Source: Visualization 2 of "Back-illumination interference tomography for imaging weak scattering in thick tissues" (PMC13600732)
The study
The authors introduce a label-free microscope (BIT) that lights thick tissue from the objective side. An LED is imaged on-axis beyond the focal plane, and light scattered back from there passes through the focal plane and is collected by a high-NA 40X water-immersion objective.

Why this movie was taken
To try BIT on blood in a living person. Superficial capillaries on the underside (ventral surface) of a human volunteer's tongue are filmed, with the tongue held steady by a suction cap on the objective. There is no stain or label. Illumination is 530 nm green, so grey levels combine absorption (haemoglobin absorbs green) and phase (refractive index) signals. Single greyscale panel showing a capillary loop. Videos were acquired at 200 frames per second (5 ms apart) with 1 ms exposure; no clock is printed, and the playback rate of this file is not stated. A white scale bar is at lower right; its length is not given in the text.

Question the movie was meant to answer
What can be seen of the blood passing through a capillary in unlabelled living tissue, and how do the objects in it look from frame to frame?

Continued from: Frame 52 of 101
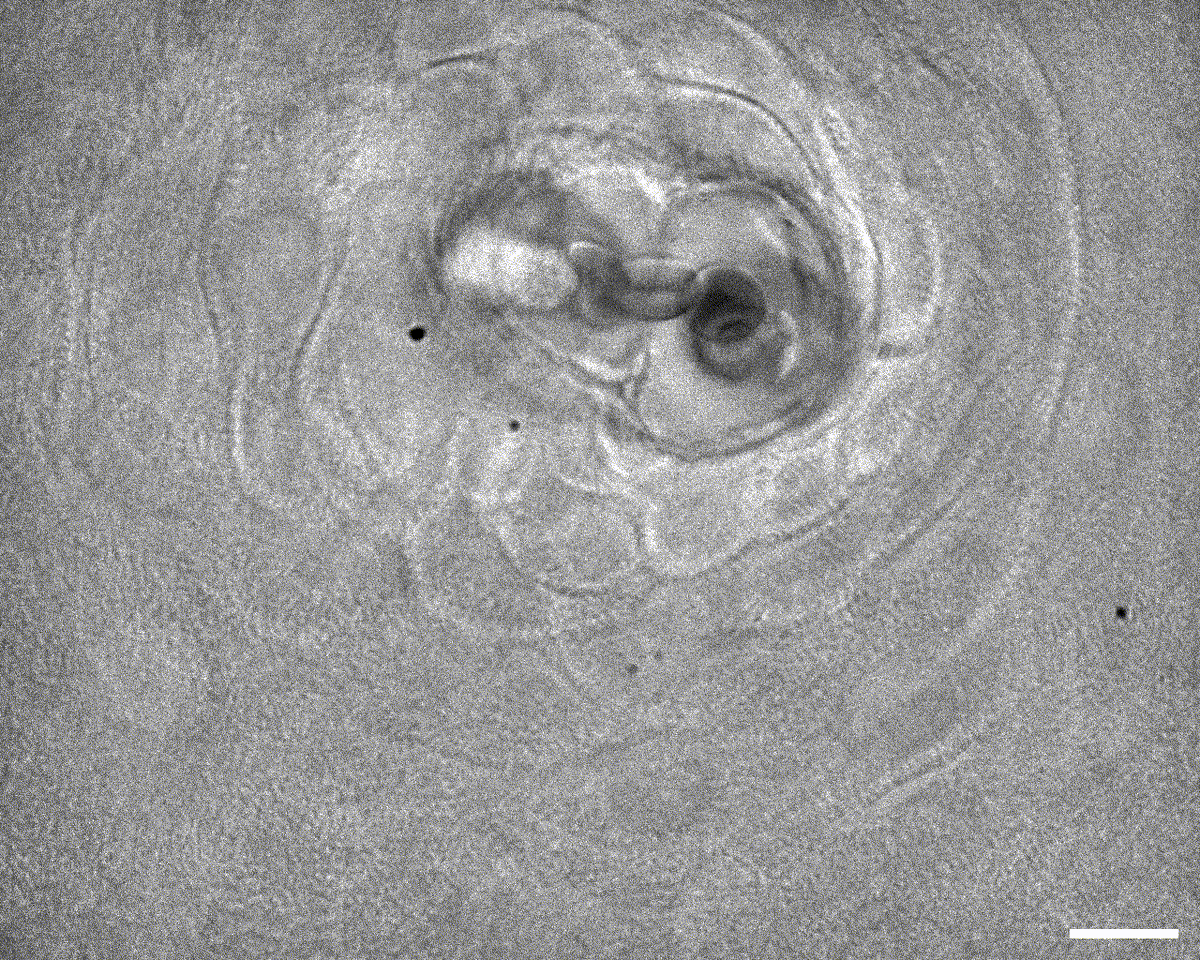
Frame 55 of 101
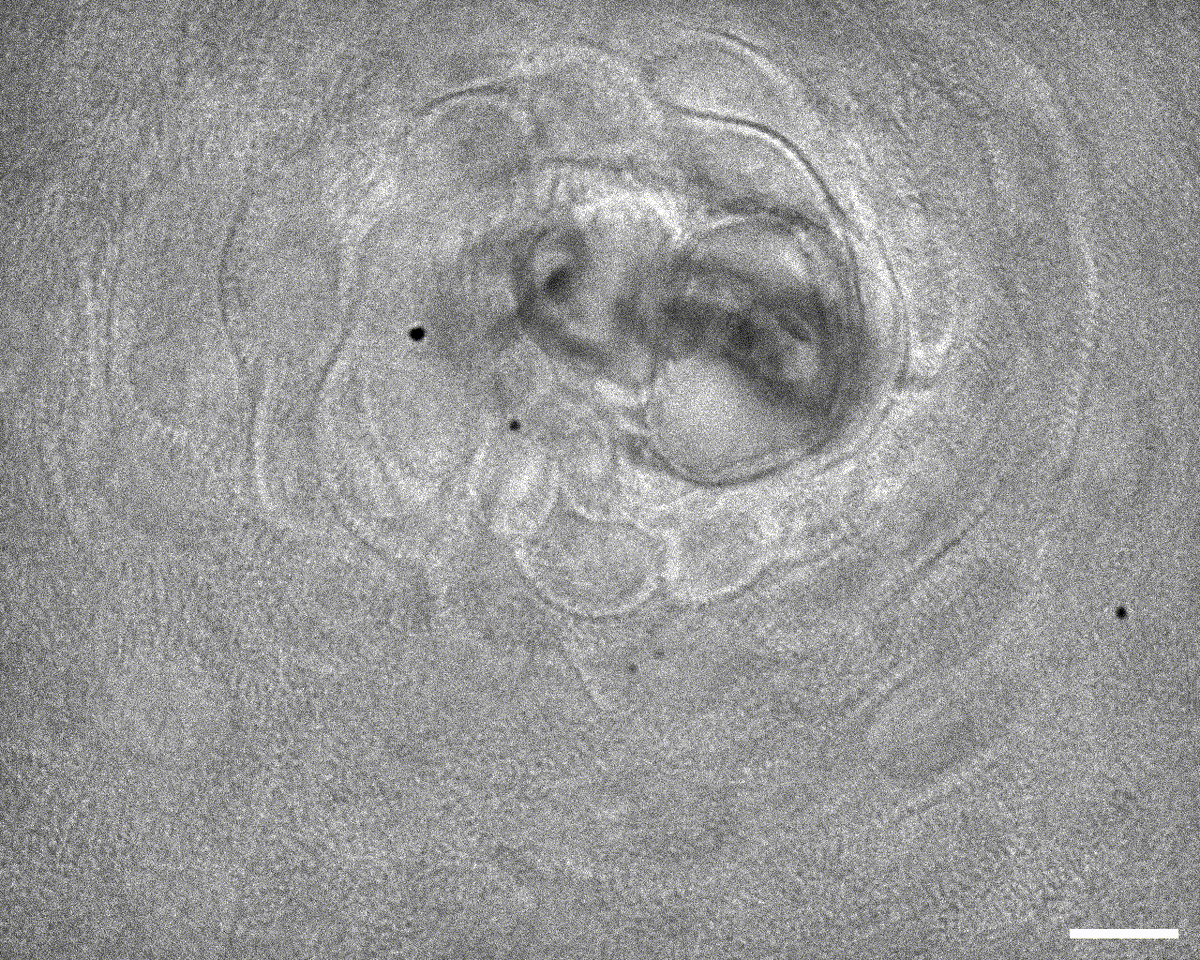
The leukocyte drops out of view as red cells take over the bend, probably because the far limb carries it away from the focal plane. It is less than two of its own lengths past the junction when its bright body blurs, and it is gone at the next view. The tissue jumps and refocuses in that same step, about twice as far as in neighbouring steps, so focus may contribute and slightly more than 5 ms may have passed.

The red cell at the leukocyte's rear and the lengthwise cell first advance together. In the jump, a pair of overlapping cells, a dark crescent with a ring below it, probably crosses from the mouth into the far limb, since a very similar crescent and ring reappears there about 0.8 scale bar further on. One frame later only a single ringed profile with a trailing dark band remains. This probably reflects tilting, overlap and defocus along the curve, and individual identities are lost.

A short gap opens at the junction behind that pair, as expected if cells run ahead once over the bend while those at the mouth are still climbing toward the lens. A blurred, haemoglobin-rich stream then fills it, suggesting that crowded red cells are following the leukocyte. The lower pale pocket stays empty, so the stream still uses only part of the rounded profile.

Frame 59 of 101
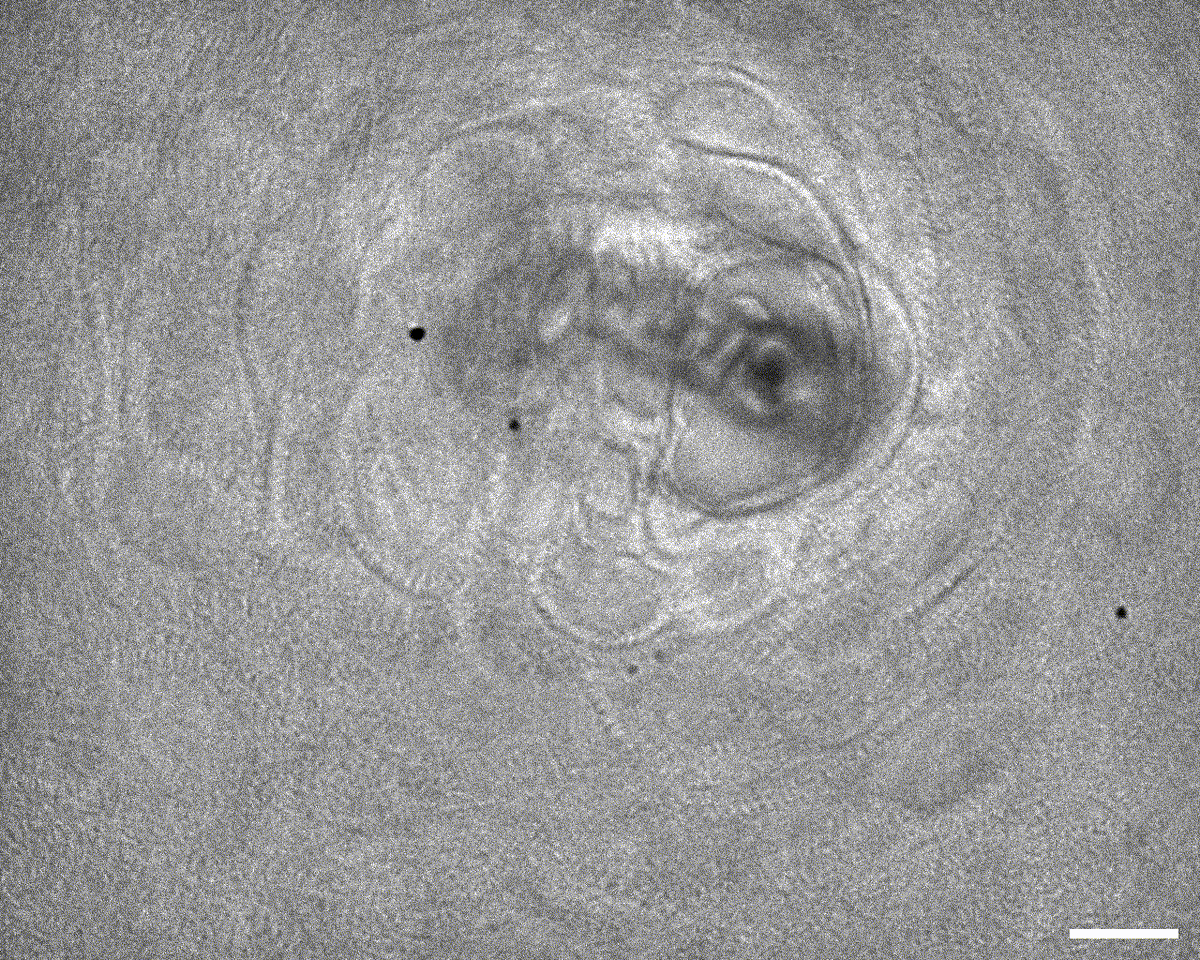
Red cells are arriving behind the leukocyte in closely spaced groups. The junction fills with dark, haemoglobin-rich bodies, becomes paler for about 10 ms or a little longer, then fills again with a row of narrow, bright-edged bodies leading into the far limb. This is probably one train passing, then a short plasma gap, then the next train. The tissue jumps as the new row appears, so an acquisition or two may be missing there. No second leukocyte can be recognised in the gap.

Inside the rounded border, a dark core stays in almost the same place relative to the tissue for at least 15 ms, while the rings and overlapping edges around it change at every view. Successive red cells probably look alike there as they turn upward into the bend, stacked in the light path, which supports the earlier recurrence idea; one slowed cell is less likely while the junction keeps renewing.

A small, crisp-edged body appears beyond the junction late on, perhaps a red cell's edge or a platelet, but it cannot be followed securely. The lower pale pocket remains cell-free as the tissue slides.

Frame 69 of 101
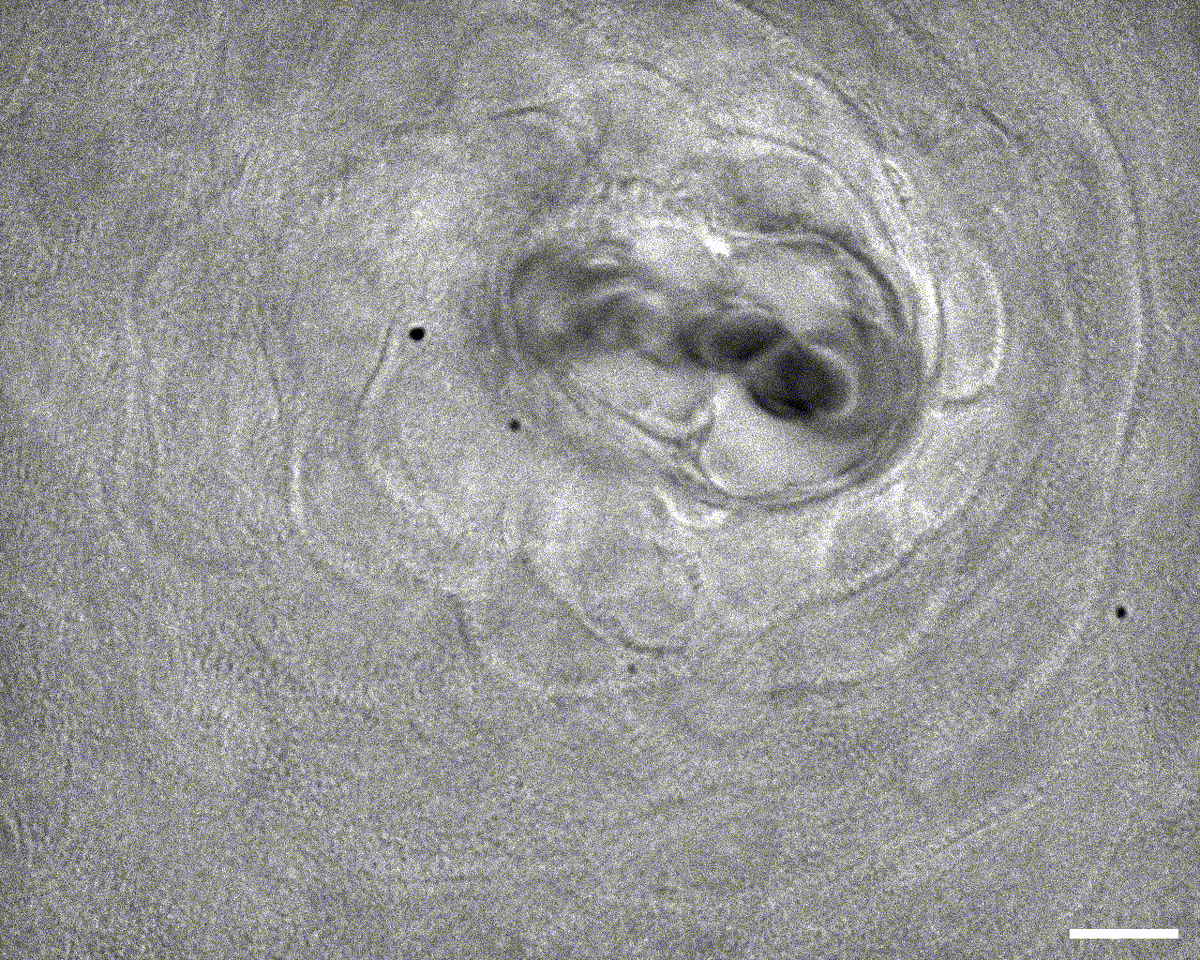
Red cells fill both limbs again, packed as a nearly continuous train, with no clear plasma gap or second leukocyte in the last 15–25 ms. For about 30 ms only blurred rings and dark cores show; then, in a single frame, a row of overlapping, curved edges appears, running from the rounded profile into the far limb. These are probably successive red cells, tilted and stacked. The tissue borders change and sharpen in that same step, so the switch is mainly one of focus and does not show that the blood itself became more ordered.

Two overlapping discs lie at the back of this row. About 10 ms later, two very dark, rounded bodies sit there, one leading at the junction. This may be the same pair separating, as the leader's advance would match the earlier half scale bar per frame, or new cells replacing them. Their darkness probably reflects haemoglobin overlapping along the light path.

A single oval outline now encloses both limbs, and a Y-shaped border divides the pale areas below the stream. This favours supporting cells or connective tissue of the papilla there, weakening my reading of the lower pocket as lumen.

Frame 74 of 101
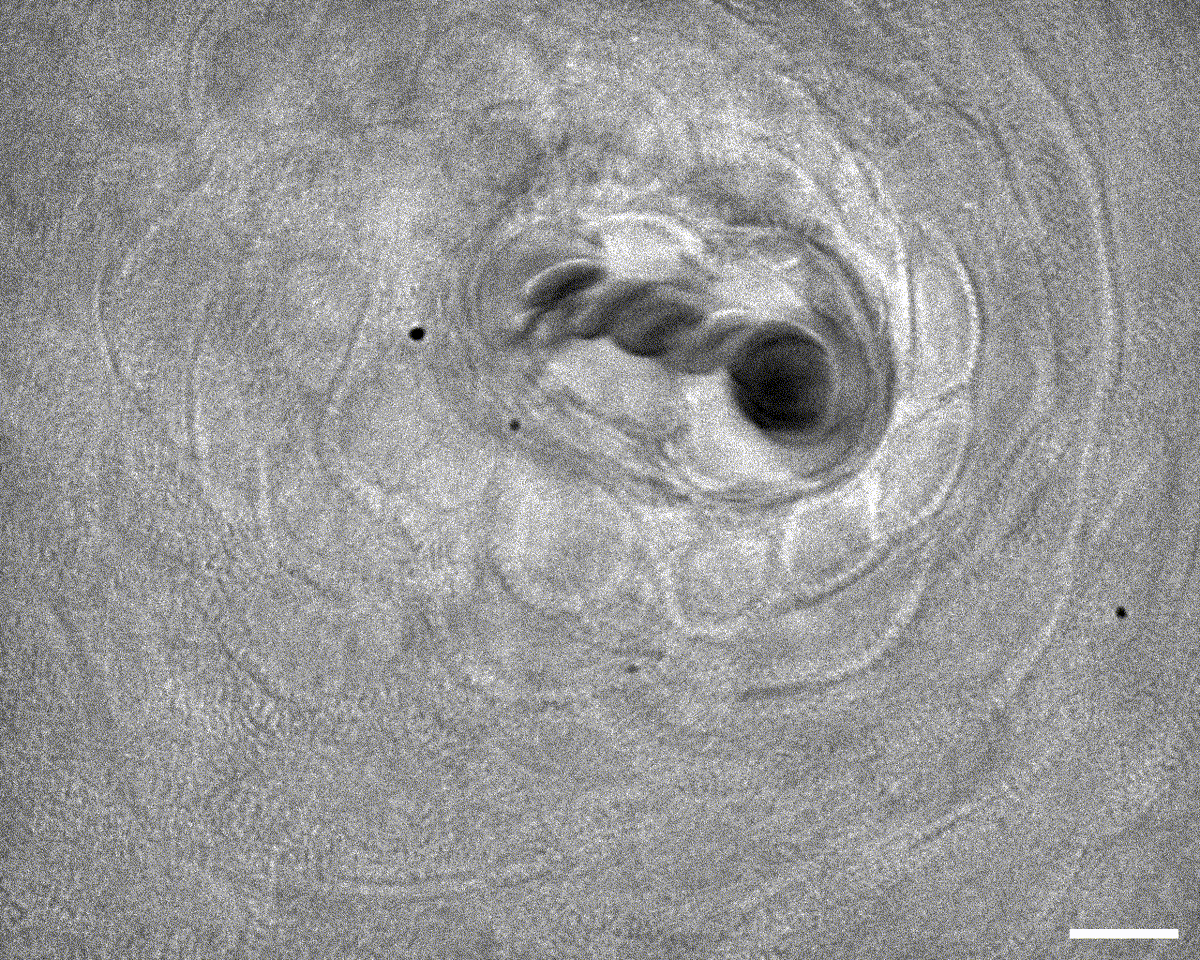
Red cells are rising through the upstream limb in dense stacks and tipping over as they enter the bend. The limb's mouth repeatedly shows a round, very dark disc, replaced at the view after its clearest appearance by a slanted stack with a paler ringed cell at its rear, then by another disc. The disc is probably red cells viewed face-on, several deep along the light path, since one cell would absorb less green light. This supports the earlier idea that the limb climbs toward the lens.

Across the junction, overlapping cells form oblique ridges like tilted coins, ending in narrow, crisp-edged cells in the far limb. Crowding may suffice; adhesive rouleaux cannot be excluded. A narrow neck separates the disc from the train ahead, and a continuous column fills the junction at the next view. The tissue jumps far in that step, so acquisitions are probably missing, and the neck may have moved on rather than closed.

The discs are about one scale bar across. If they are typical 7–8 µm red cells, the earlier steps of half a scale bar imply roughly 0.7–0.8 mm/s, close to the 1 mm/s or so reported for blood cells in human oral mucosa [PMC10587353]. The flanking pale areas remain cell-free while the tissue slides.

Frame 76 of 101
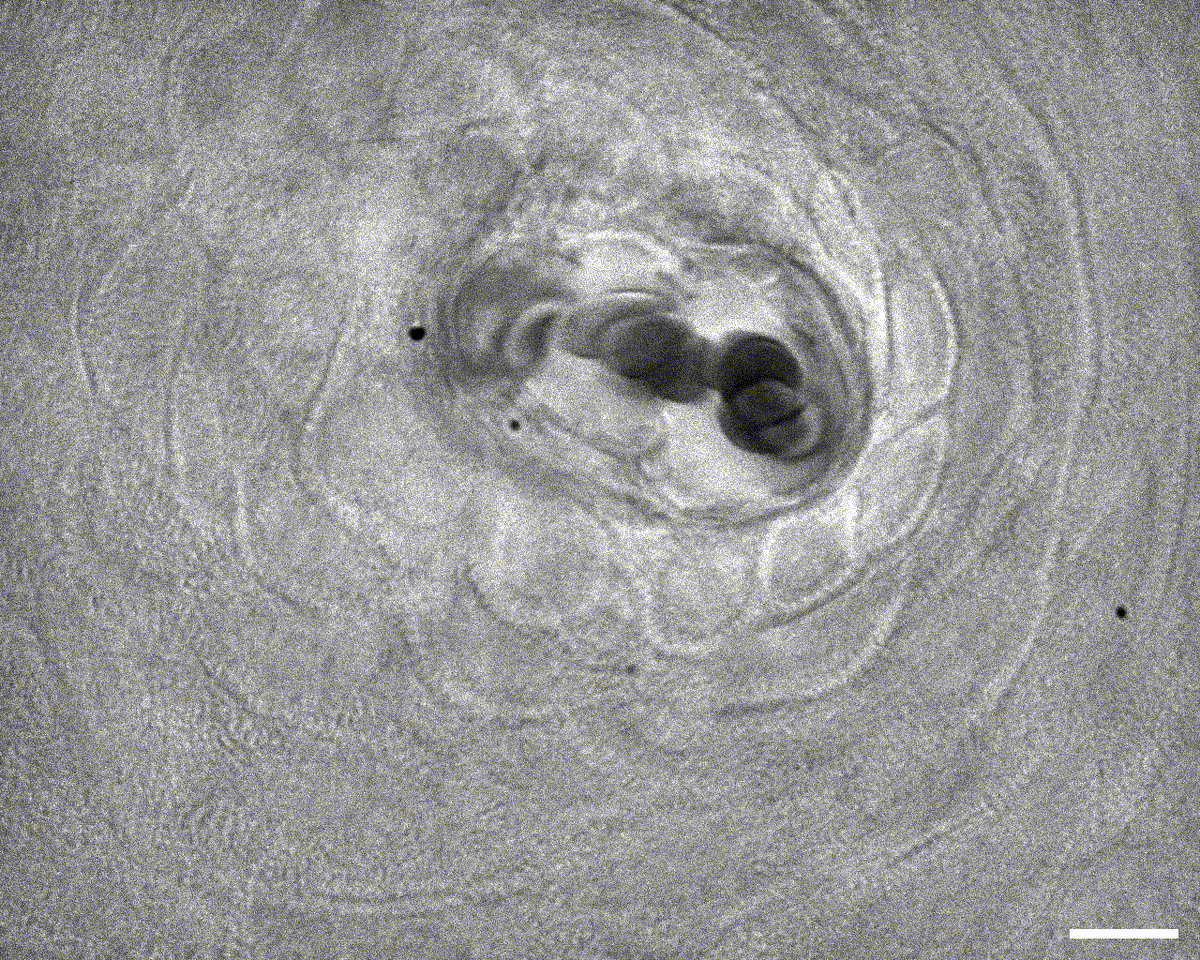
Red cells leave the upstream limb one after another, and a single cell or tight stack can now be followed between views. The very dark disc at the limb's mouth moves onto the bend in two similar steps, with another dark disc directly behind it. Tissue and cells now drift the same way; after subtracting this drift, each step of the leading body is about 0.6 scale bar, roughly 0.9 mm/s if the disc is a typical red cell. The disc behind moves less, as expected if it is still climbing toward the lens.

The leading body pales as it advances, while crossing rims appear among the followers at the mouth. This probably shows that a stack is shearing into tilted cells as the vessel turns, so less haemoglobin overlaps in the light path; refocusing could contribute. The narrow necks may be thin overlaps or small plasma gaps between groups.

Ahead, the oblique cells blur into curved, bright-edged arcs in the far limb, consistent with descending out of focus, as the leukocyte seemed to do. The flanking pale areas stay cell-free.

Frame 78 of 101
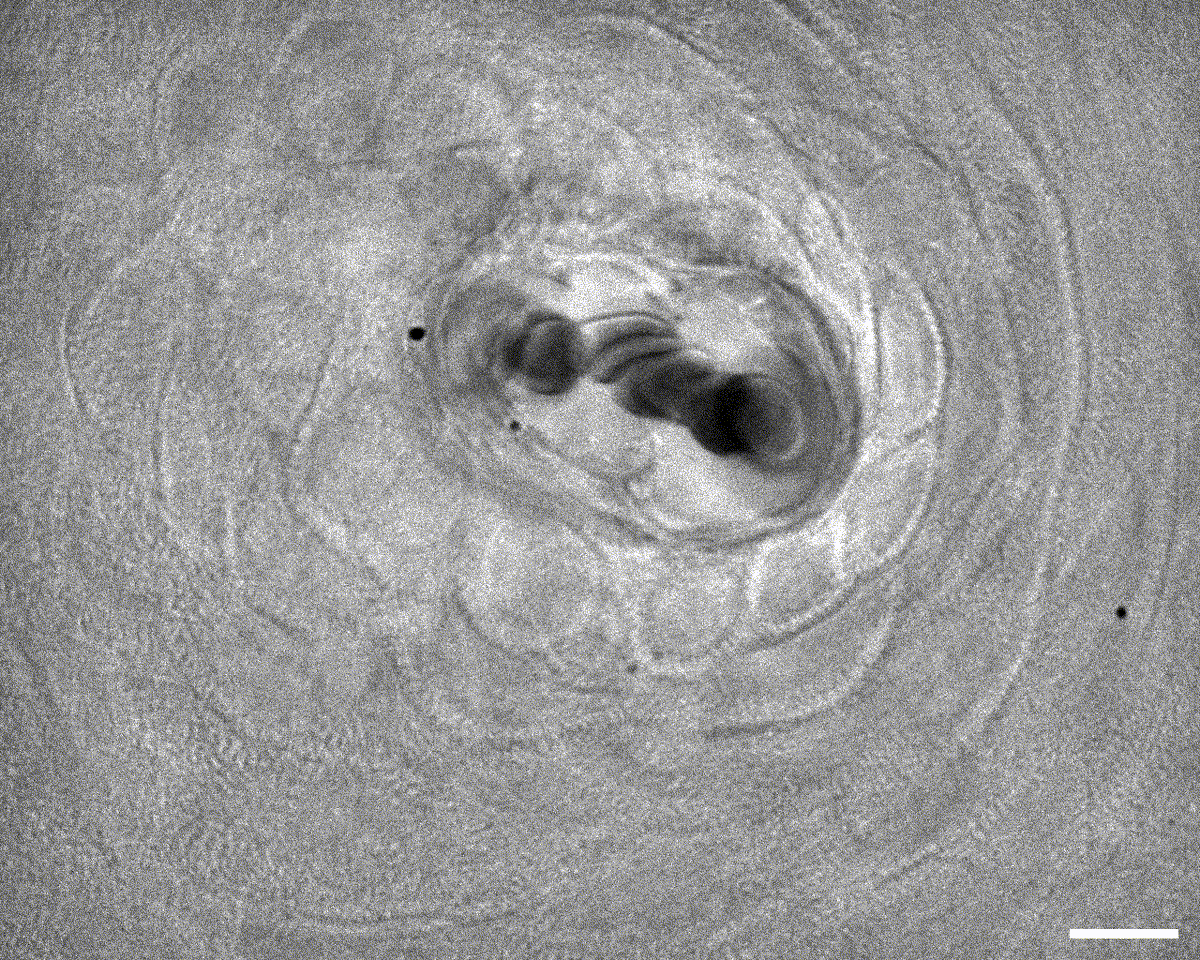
Red cells tip out of the upstream stack, cross the bend and restack as they enter the far limb, supporting the idea that the capillary arches toward the lens and back down. The very dark disc at the upstream mouth fans within 5 ms into several oblique, overlapping edges, strong evidence that it was several face-on cells rather than one. The group ahead undergoes roughly the reverse: its spread-out cells shorten into a compact, darker body as they reach the far limb, probably because more haemoglobin again overlaps in the light path.

The narrow neck between the groups travels with them, so it is a boundary within the blood column, not a fixed constriction of the vessel. After tissue drift is subtracted, it advances about 0.5 scale bar per frame, near 0.8 mm/s if the discs are typical red cells. Upstream, another dark stack and a paler, ringed disc replace the departing cells, so supply is continuous.

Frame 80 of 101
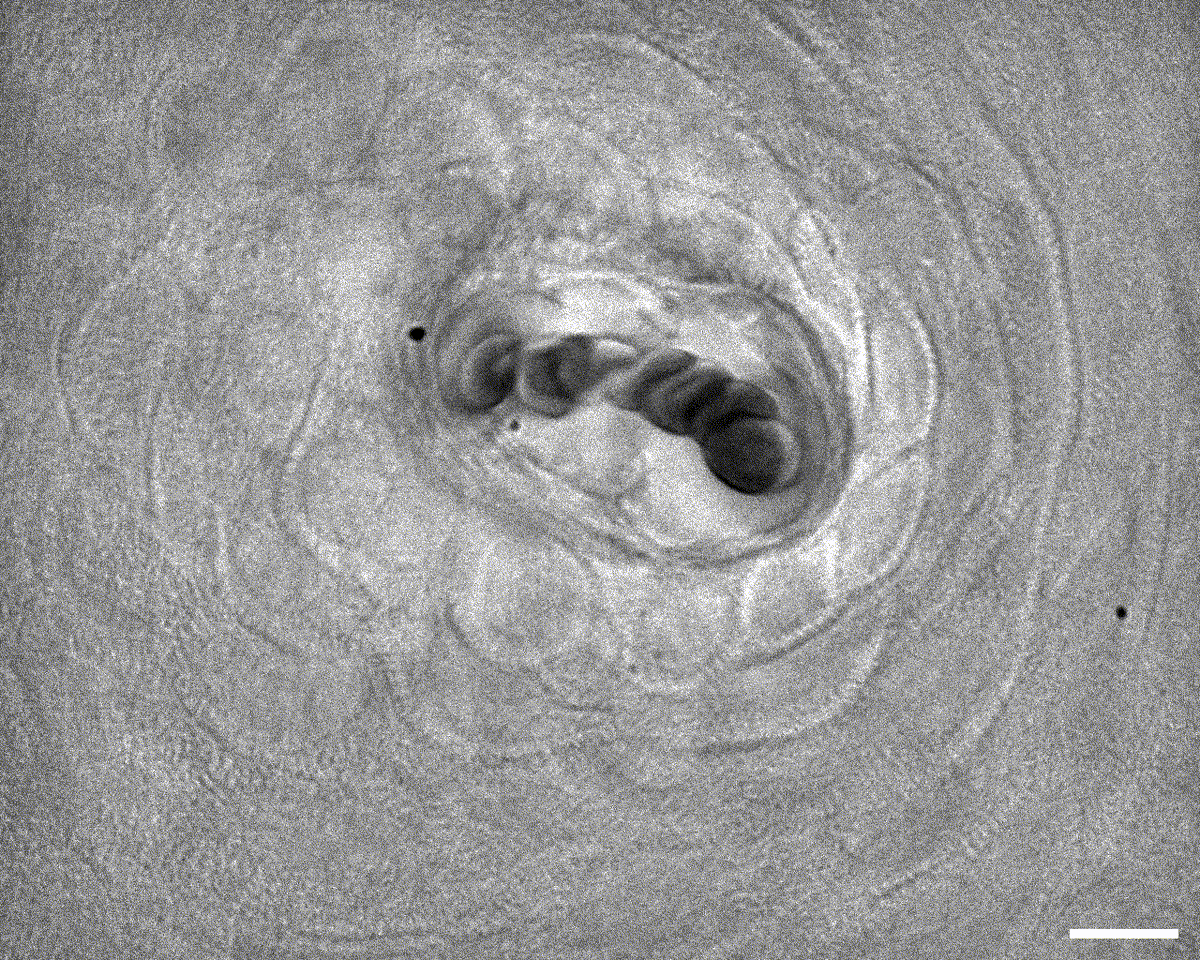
Red cells keep entering the bend as face-on stacks, shearing into tilted rows and regrouping in the far limb, so the earlier cycle now repeats with fresh cells. At the upstream mouth, the dark, ringed disc gives way by the next view to a slanted row of overlapping edges, with another rounded disc just behind it. The very dark overlap there also lightens, probably because fewer cells now lie along the light path, though refocusing could contribute.

In the first 5 ms, the leading disc and the fanned cells behind it advance together by about 0.5–0.6 scale bar after tissue drift is subtracted, consistent with the earlier 0.8–0.9 mm/s. In the second step, the fanned row is replaced by compact, curved-edged bodies in the far limb, probably the same cells restacking. The tissue moves about twice as far as in neighbouring steps, so this may span more than 5 ms, and individual identities become uncertain.

A thin, pale neck now separates these bodies from the incoming row. It may be a small plasma gap or one red cell stretched or seen edge-on. The flanking pale areas stay cell-free.

